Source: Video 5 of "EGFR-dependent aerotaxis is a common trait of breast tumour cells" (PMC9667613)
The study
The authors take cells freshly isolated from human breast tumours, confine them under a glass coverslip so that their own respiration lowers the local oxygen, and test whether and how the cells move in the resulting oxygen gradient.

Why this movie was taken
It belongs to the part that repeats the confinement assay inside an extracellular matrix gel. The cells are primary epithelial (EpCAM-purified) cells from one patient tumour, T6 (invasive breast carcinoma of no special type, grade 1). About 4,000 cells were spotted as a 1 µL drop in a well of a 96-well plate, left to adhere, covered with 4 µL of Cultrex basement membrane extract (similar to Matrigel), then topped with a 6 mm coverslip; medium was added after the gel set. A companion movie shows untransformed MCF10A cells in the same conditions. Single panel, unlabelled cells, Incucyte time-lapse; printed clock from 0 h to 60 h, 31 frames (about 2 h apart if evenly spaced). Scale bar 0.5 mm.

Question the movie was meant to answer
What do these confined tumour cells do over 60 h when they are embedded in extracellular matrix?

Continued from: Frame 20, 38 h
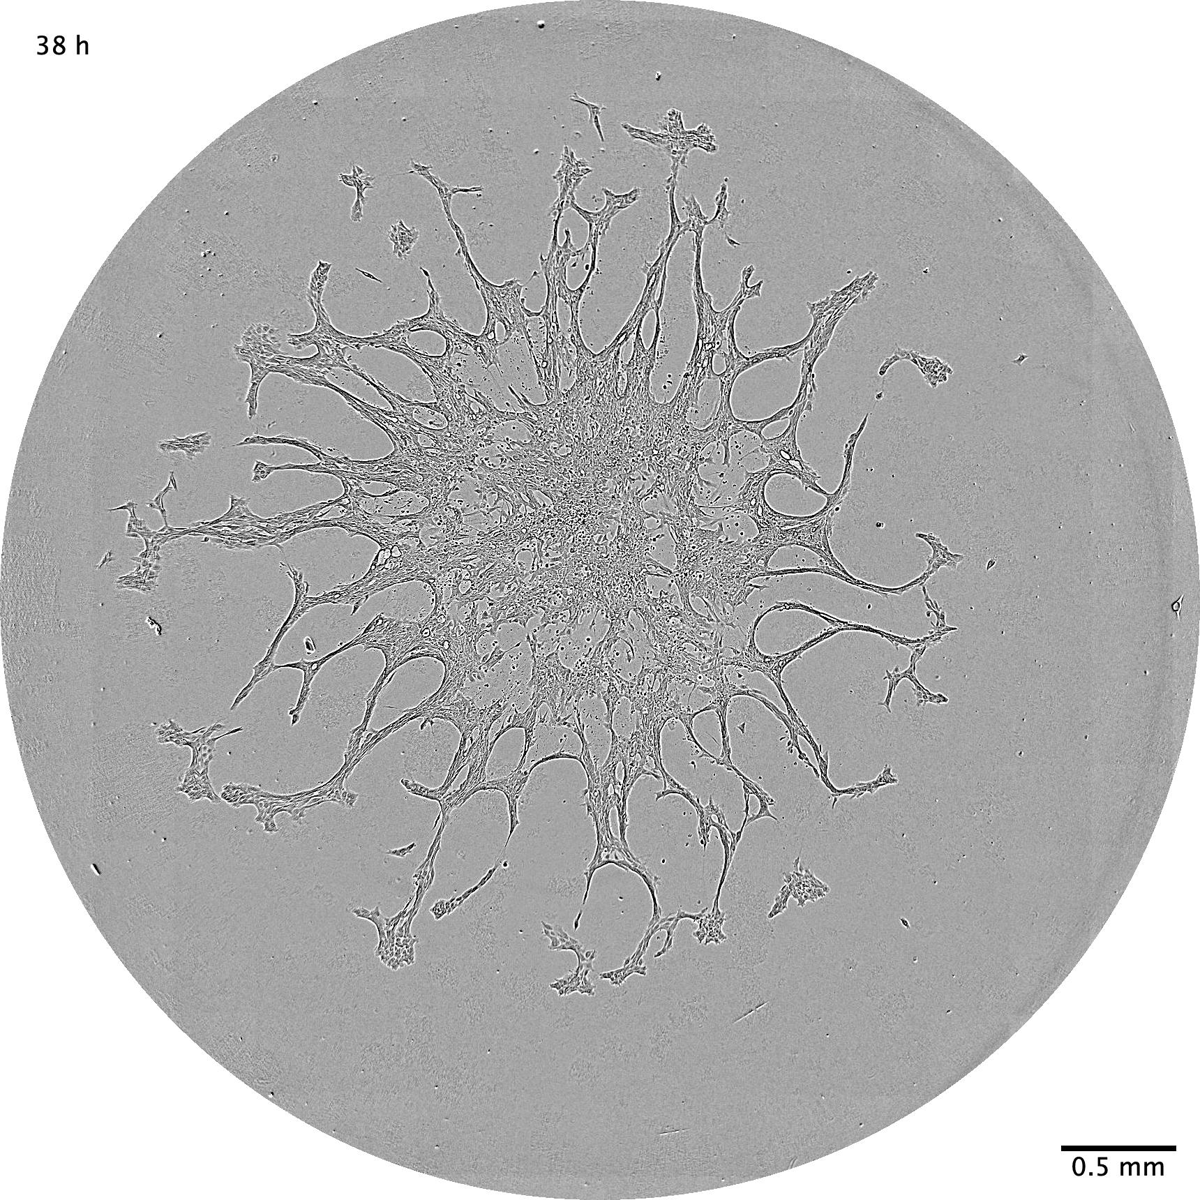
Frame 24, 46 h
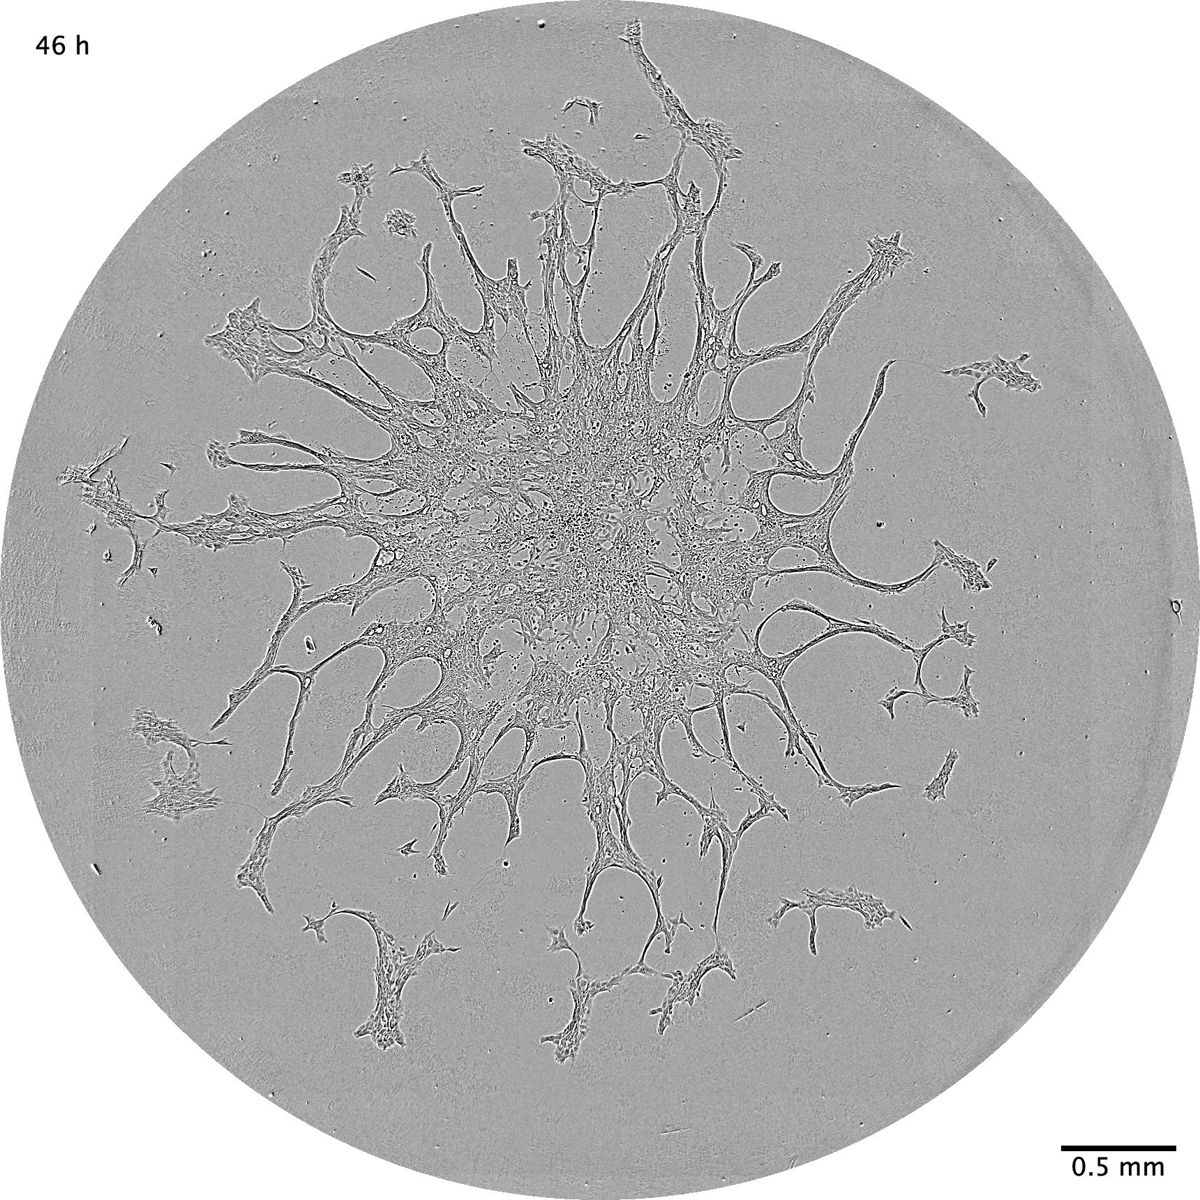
The tumour cells now alternate between releasing groups and recapturing them, so detachment is often reversible. The bottom group that broke free earlier is joined by a neighbouring arm by 40 h and stays linked to it through 46 h. An upper-left arm grows outward at roughly 35 µm/h until it reaches the stalled group freed there by 38 h. On the left, the free group meets the neighbouring tip group, and at the lower left another group rejoins an arm at about 40 h before parting again by 44 h. These contacts suggest adhesion competence persists, arguing against a full switch to single-cell migration.

The fastest leaders remain outward-directed. The attached top group stretches into a column whose tip gains about 0.4 mm in 8 h, while the separated upper-right group and a large cluster newly freed near the bottom travel about 35–45 µm/h. Spread reaches roughly 4.4 mm. Fast tips this far out weaken my suggestion that a shallower oxygen cue slows distant groups; the smallest groups at the top and upper left stall instead, so group size may help sustain polarity.

Loss continues: that large cluster separates by 42 h and a lower-right tip by 46 h. Meanwhile, a bridge closes between top arms and another fails on the right. The centre stays populated.

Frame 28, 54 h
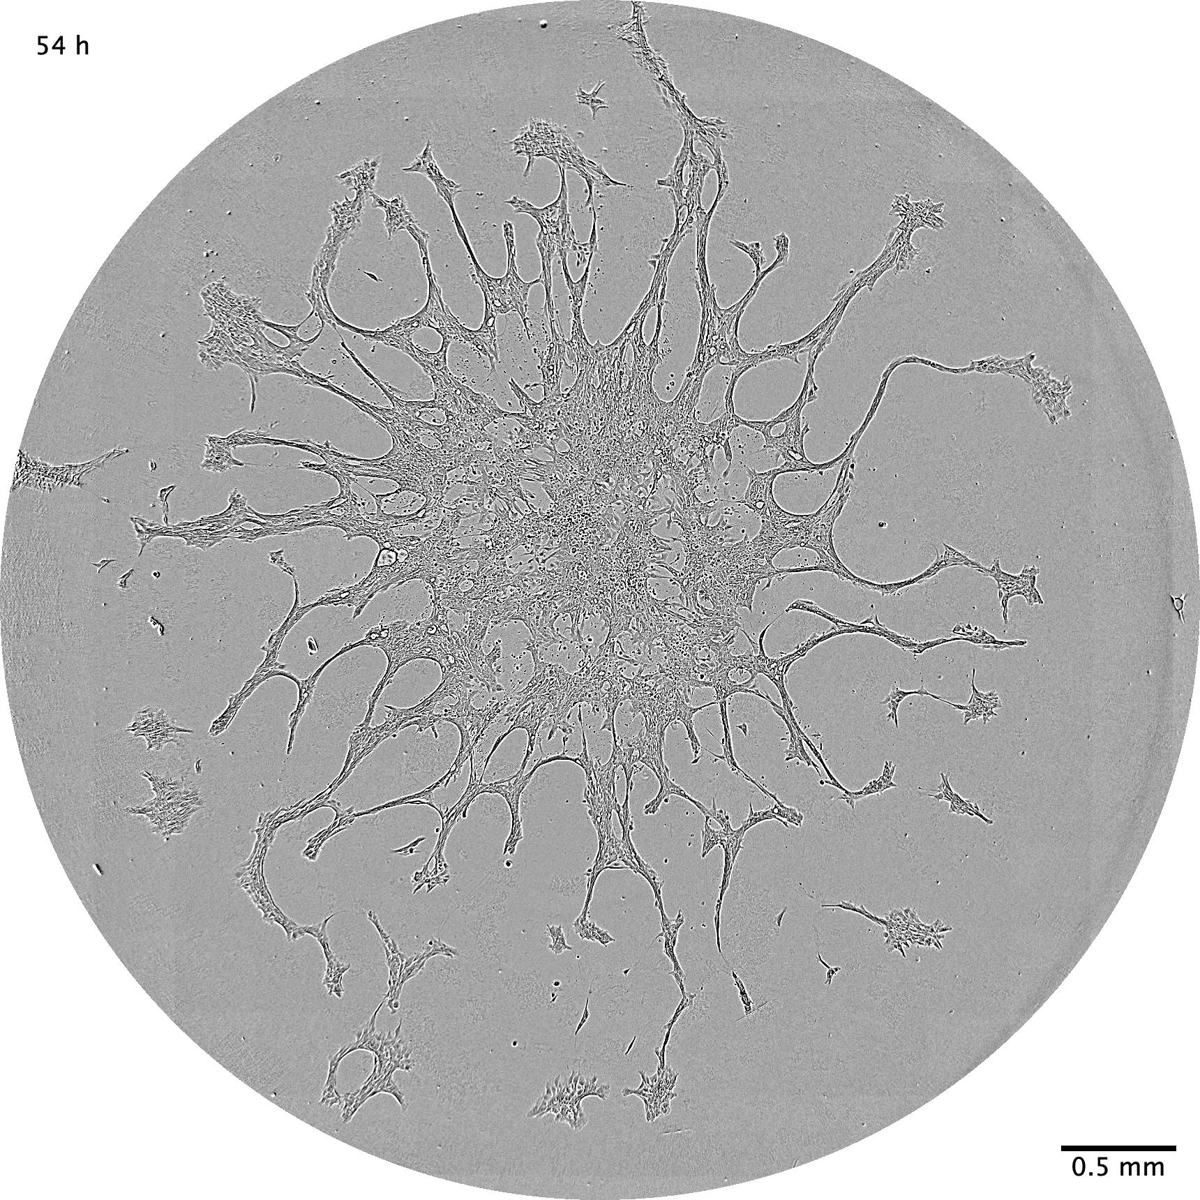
The tumour cells remain in invade, break and recapture mode, and recapture now reaches farther. At the upper right, a pointed arm bends sharply toward the group that had travelled alone; at 50 h a strand of cells spans most of the gap, joined to the group but not to the arm, and by 52 h the link is continuous. Another arm captures a stalled group at the upper left. At the lower right, a freed tip is rejoined by a thin thread at 48 h and lost again by 50 h. Near the bottom, an arm links to a free cluster, then parts again while appearing to keep cells from the bridge. Followers may be using strained or remodelled matrix left by those groups, although chance contact is possible.

The left and bottom groups still move outward at roughly 30–50 µm/h, and the left group breaks from the arm behind it by 54 h. The top column and left group reach the edge of view, so total spread can no longer be measured. The sizeable free group at the lower left splits into two, which become spiky on all sides and nearly stall, weakening my idea that group size alone sustains polarity; loss of a common leading edge fits better.

Bridges also fail at the top, bottom and right, leaving a few single cells behind, while the centre stays populated, so dispersal is still partial and mainly collective.

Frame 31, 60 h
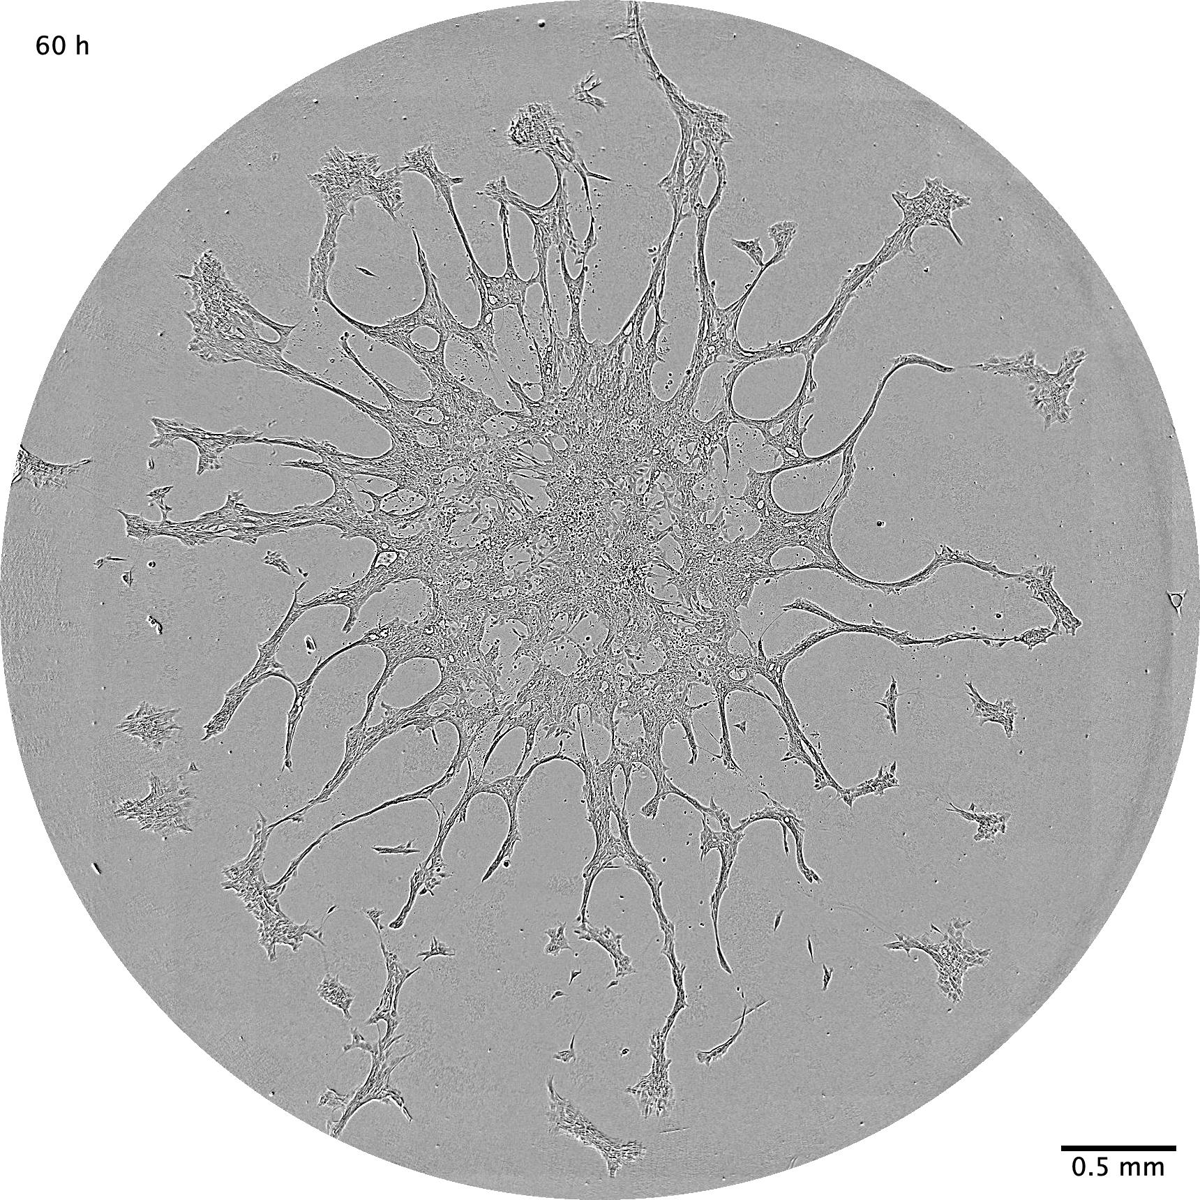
By 60 h the tumour cells are still invading collectively, leaving a populated centre, a branching network and a scatter of freed groups. Directed movement persists: an upper-left arm still extends at about 40 µm/h, the lower-right group travels outward at roughly 40 µm/h, and the bottom groups at about 25–30 µm/h. The upper-right arm tip advances at only about 20 µm/h, and the two lower-left groups remain nearly stalled.

Junctions keep remodelling. Two right-hand arms meet at their tips and close a long loop, and two lower-left arms join. Two arm heads at the upper left coalesce while one of their stalks snaps, leaving a tapered stump. The captured upper-right group loses its bridge again, small tip groups separate on the left, lower left and bottom, and the bottom-left ring opens.

Matrix therefore does not prevent dispersal. The sustained outward bias fits aerotaxis, but without oxygen measurements or an unconfined control, crowding and persistent polarity remain possible contributors.

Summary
Primary breast tumour cells under basement membrane extract invade collectively. Tip groups lead, probably pulling on matrix through integrins, while followers stay attached, probably through cadherins; in patient ductal carcinomas, collectively invading strands do retain adherens junctions (PMC5711975). Respiration under glass should make oxygen rise toward the coverslip edge, as measured over confined MCF10A colonies (PMC6208388), and could orient the cells, but oxygen is not measured here.

At 0 h the cells form a colony about 1.5 mm wide with many rounded cells. They spread into a cohesive sheet by 4 h, sprout points from about 6 h and build radial multicellular arms by 16 h. Arms advance at roughly 25–55 µm/h, and neighbours fuse into loops by 22 h. Leaders then outrun their followers: stalks thin, and compact groups break free from about 24 h. Spread reaches about 3.2 mm at 30 h and 4.4 mm at 46 h. From about 34 h arms also recapture some groups, some only for a few hours, so separation is partly reversible. From about 48 h leading cells reach the edge of view. At 60 h some tips still advance, some freed groups have stalled, and the centre remains populated.

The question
Embedded in matrix, confined tumour cells disperse outward in nearly every direction, mainly as connected arms that later release multicellular groups. The movie answers what they do clearly: 0 h shows the compact start, 16 h the radial arms, 30 h the network and first freed groups, and 46 and 60 h wide but incomplete dispersal. In the companion movie, MCF10A cells under the same conditions spread only from about 1.6 to 2.0 mm² in 60 h and keep a compact, short-pointed edge. The long arms and freed groups are therefore not what every confined mammary epithelial colony does in this gel.

It answers why only partly. Outward bias and continued travel of some detached groups fit aerotaxis, but crowding, persistent polarity and matrix guidance remain possible. There is no oxygen readout or unconfined control here, and this is one tumour. The movie also cannot show whether cells cross the gel or slide beneath it.

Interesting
1. Stalks break while the tip groups stay compact, and arms later rejoin some groups (24–60 h). This suggests local tension beating adhesion rather than general junction loss. The pattern is clear; the mechanism is moderately likely. Test with live E-cadherin and myosin reporters, low-dose blebbistatin and laser cutting of stalks.

2. Some freed groups travel at 35–50 µm/h while others become spiky all round and stall, even sizeable ones (lower left, 50–60 h). A shared leading edge may matter more than size. Low confidence: local oxygen or matrix could differ. Track polarity with a Rac reporter alongside oxygen-sensing film.

3. The centre stays populated, near its original footprint, despite the exodus. It may hold a non-migratory subset or be replenished by division. Persistence is clear; the cause is unknown. Track nuclei with a cell-cycle reporter, and stain core and tips for keratins, vimentin and a hypoxia marker, which would also check whether spindle cells are tumour epithelium or contaminating stroma.

